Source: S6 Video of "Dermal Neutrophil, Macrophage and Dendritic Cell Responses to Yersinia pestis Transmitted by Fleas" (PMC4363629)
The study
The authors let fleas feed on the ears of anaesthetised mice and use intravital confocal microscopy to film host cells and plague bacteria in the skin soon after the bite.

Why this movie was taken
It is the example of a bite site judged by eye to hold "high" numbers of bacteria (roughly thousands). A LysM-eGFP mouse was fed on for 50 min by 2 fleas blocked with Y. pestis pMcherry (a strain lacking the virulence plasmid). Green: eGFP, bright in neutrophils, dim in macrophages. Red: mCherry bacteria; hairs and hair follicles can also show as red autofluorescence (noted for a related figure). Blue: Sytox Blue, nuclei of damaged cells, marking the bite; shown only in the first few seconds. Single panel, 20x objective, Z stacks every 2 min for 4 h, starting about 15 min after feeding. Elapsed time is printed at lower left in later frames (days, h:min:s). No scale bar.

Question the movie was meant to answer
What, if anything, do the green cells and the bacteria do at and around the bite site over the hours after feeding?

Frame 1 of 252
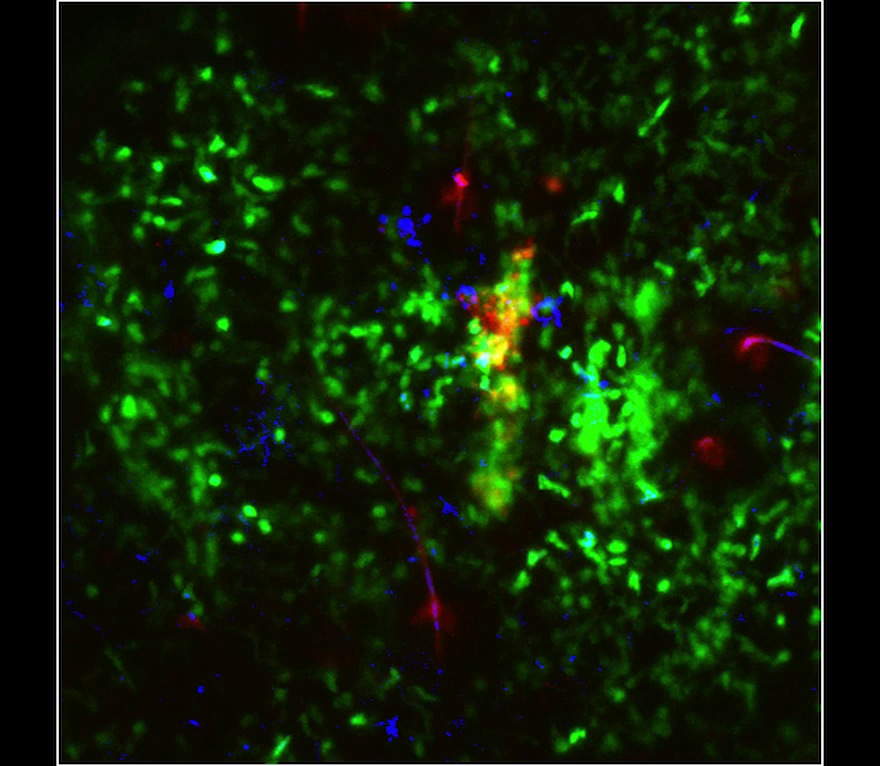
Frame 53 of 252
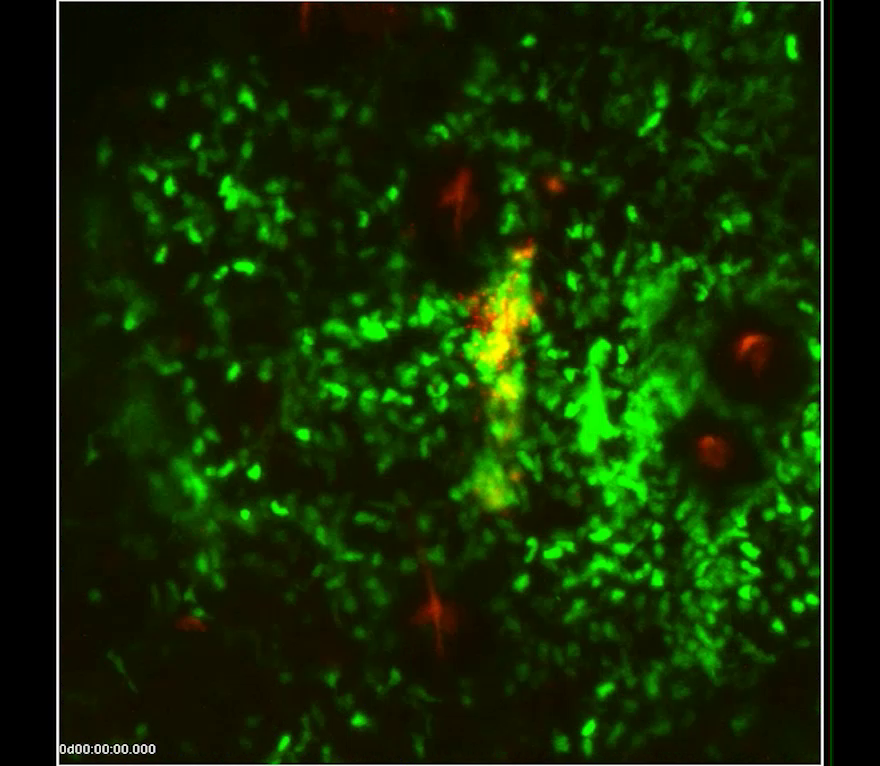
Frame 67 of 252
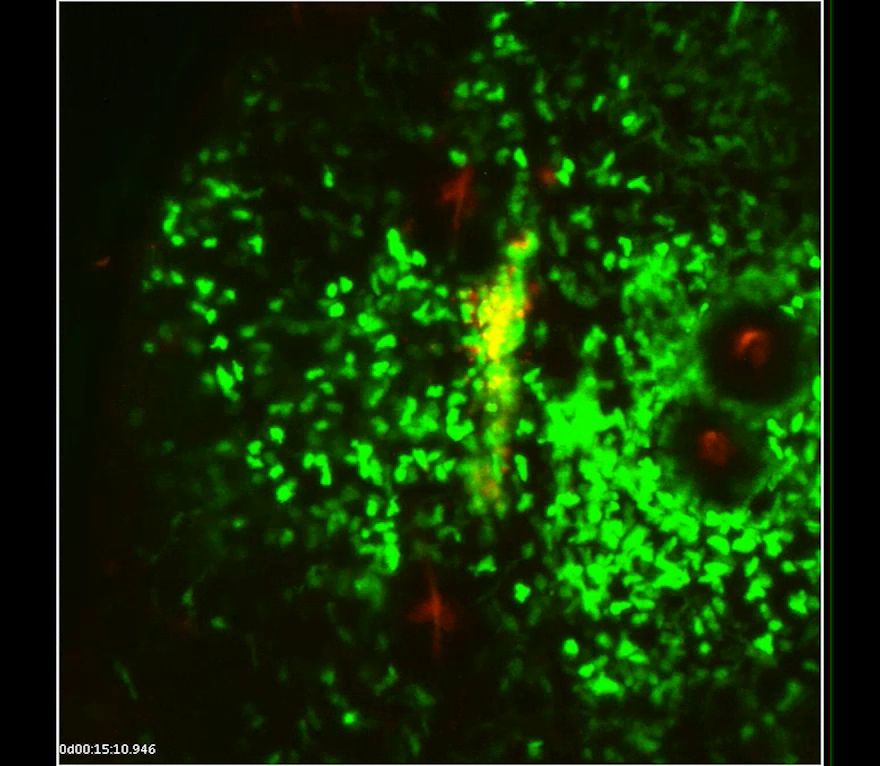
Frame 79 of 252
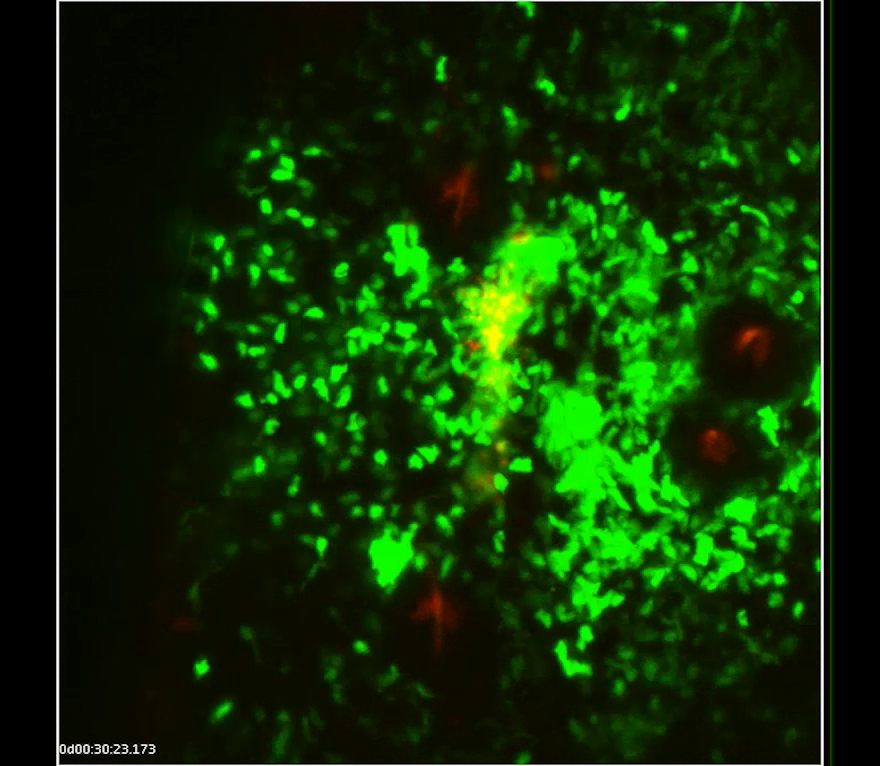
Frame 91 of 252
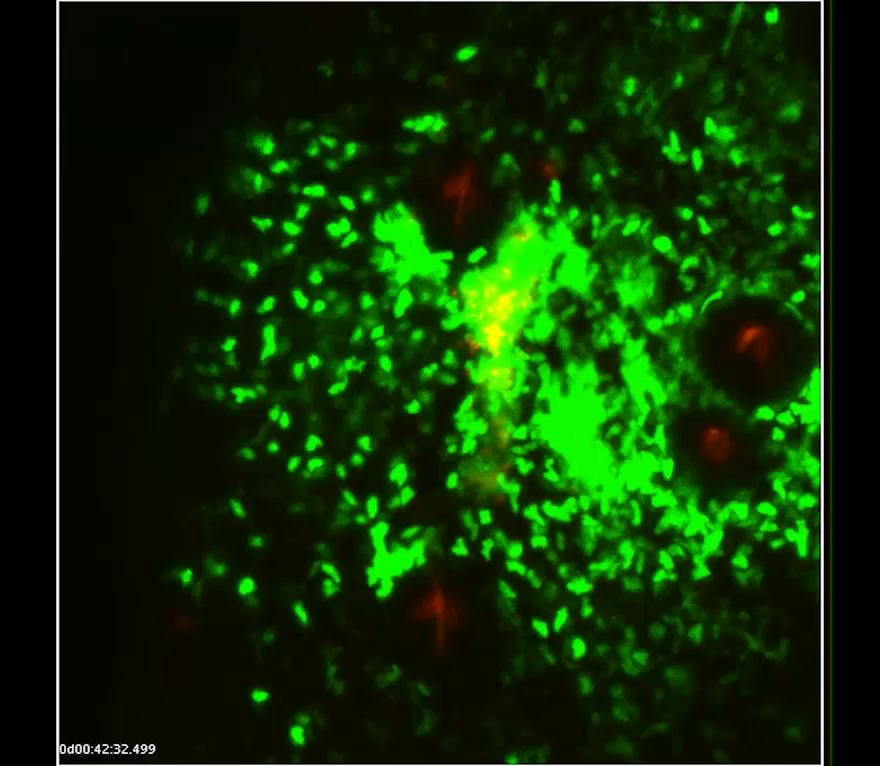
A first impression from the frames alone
The largest neutrophil swarm is centred beside the bacteria and never re-centres on them. Frames: a narrow eGFP cluster running roughly parallel to the deposit is already present in the opening still. It widens by about 12 to 15 min and becomes the core of the final mass. At 225 min the visible mCherry still lies along one flank of that mass. Established: tissue damage alone can start neutrophil swarming. Inference: this may be a second probe track with injury, saliva or very few bacteria that outcompetes the bacterial track. If so, bacterial load would not set where the swarm centres.

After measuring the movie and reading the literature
Two neutrophil clusters, one on bacteria, merge
In one filmed flea bite carrying plague bacteria, neutrophils packed onto the bacteria and also around a separate spot beside them, and the two crowds fused into one lopsided mass with the visible bacteria along one edge.

The first reader saw a neutrophil mass beside the plague bacteria and proposed that a second probe site had outcompeted them. The lopsidedness is real in this one bite. The competition is not shown, and its cause could not be tested: vessels, depth and bacteria were not independently labelled.

A separate green cluster lies about 113 px right of the deposit in the opening still. The final mass is centred 58-65 px right and about 30 px below the visible bacteria at 5 of 5 thresholds. Four of four hair follicles moved 11 px or less, so drift does not explain it.

There are two cores, however. By about 27-30 min one dense core sits on the bacteria and another in the cluster to the right, with a dark gap between. They fill in parallel; a lead for the deposit disappears when its outline is slightly enlarged. At the strictest threshold the largest object is on the bacteria in 4 of 4 sampled frames from 15 to 60 min; at lower thresholds it is off them at 15 and 30 min. The gap then closes and the fused mass covers 92% of the deposit by an hour and all of it at the end. The centroid of the fused mass is nearer the bacteria than the early off-deposit cluster was, but a broad green peak drifts the other way late on. Saturation prevents a firm statement about the densest point.

What seeded the second core is unknown. Dead-cell stain near it is about three times the field average but a third of that near the bacteria, and pure-blue pixels are not enriched inside it. Reprobing by blocked fleas is plausible, since the paper describes clustered stain and S3 forms a compact swarm without visible bacteria. A venule fits too. So would dim bacteria: faint red there in the first still was not separated from colour crosstalk.

The merging pair appears in 0 of 5 other movies. S5, the only other one with visible bacteria and a large swarm, is centred on the damage mark and overlaps part of the bacterial track. S4 forms no swarm; S1 and S2 have small clusters near damage.

Fig 4 prints the asymmetric stills without comment in the text read; Fig 2 was not opened. The nearest opened paper describes sand fly bites where neutrophils swarm at damage and parasites may lie elsewhere. What is left is a single flea example in which swarms on and beside the bacteria fuse. Labelled vessels and sections stained for bacteria would decide its cause.

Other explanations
1. A venule beside the deposit that delivers or holds neutrophils (about 30%). For: the early cluster is a narrow stripe roughly parallel to the deposit and many cells crowd the lower right by 15 min; in S2 neutrophils line an arc beside Sytox damage. Against: the stripe becomes a broad solid mass. Not testable without a vessel label.
2. Bacteria at the second focus, dim, deep or covered (about 20%). For: faint diffuse red at the cluster in the frame 1 red channel, not separated from green-to-red crosstalk; a few red specks there late (red right of x545 rises from 0.4% at frame 53 to 2.7-3.5%). Against: faint red cell shapes also appear across the field in frame 1, which fits crosstalk; no deposit-like bright red is seen there at any sampled time.
3. Imaging artefact making the offset (about 5%). Against: small follicle movement and the offset holding at all thresholds. The left edge of the field darkens.
4. The second focus outcompetes the bacteria, as the first reader inferred (under 10%). Against: a dense core forms on the deposit in parallel and stays. For: the broad-scale peak shifts to the right late, although saturation weakens this.

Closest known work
Nearest: PMC7660907 (opened by keyword), Leishmania delivered by sand fly bite in mouse skin. Same: neutrophils swarm tightly at the presumed vascular damage, and parasites deposited away from it have little or no neutrophil contact, so swarm centre and pathogen deposit can be separate. Differs: protozoan, sand fly; here the deposit itself is also swarmed and covered. Left as new: one flea bite where a core on the bacteria and a core beside them fuse.
PMC4363629 (the source, opened): large swarms at blocked bites without visible bacteria; this movie, offset not described in the text read.
PMC9038224 (review, opened by keyword): neutrophils leave clusters and reroute to others; swarming occurs with cell death and with microbial particles. Differs: no flea bite or fused pair in the passages read.
PMC8298094 and PMC10777075: abstracts seen only. Chtanova et al. 2008: seen only as a citation, not opened.

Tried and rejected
Single-threshold centroid tracking alone: it jumps between the two foci before fusion, so profiles, a fill-time map and a threshold series were added. Deposit leading the other core: not upheld with the dilated deposit region. Sytox enrichment as proof of a second probe: marginal, and overlapping green cells. A 15-17% blue comparison in checks disagreed with a check (3.4%); the earlier masks took in the image edge rows, most likely the white frame, so a check is used. Red loss as killing: not separable from bleaching or dimming. Automatic Sytox peak in S3 (56 px) and automatic red centroid in S5 are unreliable; S3 and S5 rest mainly on viewing.

